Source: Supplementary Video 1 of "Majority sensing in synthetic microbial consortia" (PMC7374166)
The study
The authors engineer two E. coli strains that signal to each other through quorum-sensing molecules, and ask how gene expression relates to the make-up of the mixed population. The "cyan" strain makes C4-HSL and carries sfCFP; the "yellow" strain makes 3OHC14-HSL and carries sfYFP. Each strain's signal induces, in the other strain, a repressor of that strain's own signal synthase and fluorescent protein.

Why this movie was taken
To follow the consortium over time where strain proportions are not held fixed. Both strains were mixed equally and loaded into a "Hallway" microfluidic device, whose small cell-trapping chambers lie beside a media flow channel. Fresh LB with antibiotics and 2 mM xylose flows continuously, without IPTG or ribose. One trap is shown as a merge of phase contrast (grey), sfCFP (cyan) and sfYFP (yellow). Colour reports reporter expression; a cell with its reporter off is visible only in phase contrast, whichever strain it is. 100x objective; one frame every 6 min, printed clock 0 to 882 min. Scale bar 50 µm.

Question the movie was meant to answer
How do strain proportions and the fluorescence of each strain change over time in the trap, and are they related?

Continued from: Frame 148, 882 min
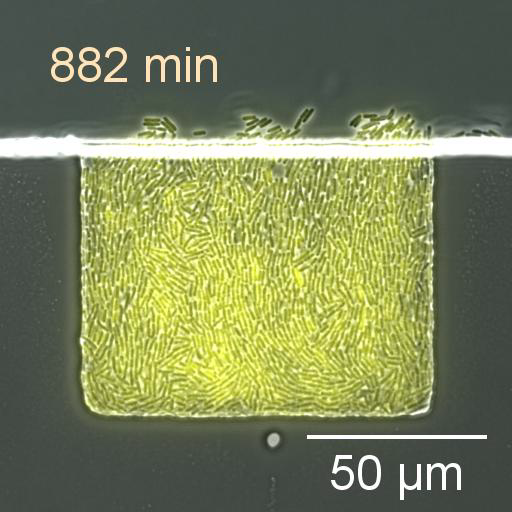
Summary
Two E. coli strains repress each other's signal synthase and reporter through C4-HSL and 3OHC14-HSL, while growth in the trap pushes overflow into the channel. At 0 min the sfCFP strain filled most of the trap and expressed its reporter. Silent cells, later revealed as mostly sfYFP strain, lined much of the back wall. Doubling about every 30-35 min, their descendants displaced most sfCFP cells by about 100 min. Faint sfYFP appeared in one group from about 18-24 min, spread from 48-54 min and covered nearly the whole sfYFP territory by 126 min, presumably as C4-HSL fell. The sfCFP minority kept one back corner and went on making reporter until about 174 min. It then faded faster than growth alone would dilute it, was nearly dark by 276 min and lost its last corner traces after about 306 min, presumably repressed by 3OHC14-HSL. The silenced cells kept growing as a dark column about 12-13 µm wide, which narrowed sharply at 480-576 min, lost its corner by about 800 min and had almost completely washed out by 882 min, without regaining expression.

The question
The movie answers partly. Strain proportions reversed, and expression broadly followed the majority: sfCFP on with the other strain silent at 0 min, mixed states at 66-252 min, sfYFP alone from about 310 min. The relation is switch-like and delayed rather than proportional. sfCFP was silenced while its strain still held over a tenth of the trap's width, and further loss went with only a slight rise in sfYFP. Causation is not shown: neither signal is measured, silent cells are identified only by lineage and context, and expression at 0 min may reflect earlier culture. This is one trap with one takeover. In another trap with the same circuit, sfCFP cells stayed bright as a minority for over five hours before going dark; silent cells later refilled the trap and sfCFP returned as sfYFP was flushed out. So the delay varies between traps, and the silenced state is probably reversible when the majority changes.

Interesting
1. Back-wall position may decide the winner. The initially silent strain held less area but most of the back wall, and took over while both strains stretched toward the channel at similar rates. I am fairly confident; in simulated traps too, the anchoring cell decides which strain fills a column [PMC8489724]. Constitutive strain markers, many traps with different starting layouts and non-signalling controls would test it.

2. Neighbouring lineages kept different expression states: bright, dim and silent cells, probably mostly sfCFP strain, lay side by side at 126 min, and the silent ones descended from cells already silent beside the corner in the first half hour. Because signals should diffuse quickly, inherited repressor, reporter or plasmid differences are plausible. The ancestry is fairly clear, the cause uncertain. Single-cell lineage tracking under fixed external HSL, with a repressor reporter, would test it.

3. The silenced column barely changed for about two hours, then halved in width within about 100 min, when sfYFP cells behind the border turned crosswise and drifted toward the wall about twice as fast. Silent cells kept streaming out at the same rate throughout, so a growth deficit is unlikely and a silent minority can probably be lost mechanically. Crosswise cells invade columns in simulations as well [PMC8489724]. I am moderately confident. Measuring single-cell growth and orientation across the border in many traps, beside mechanical simulations, would test it.

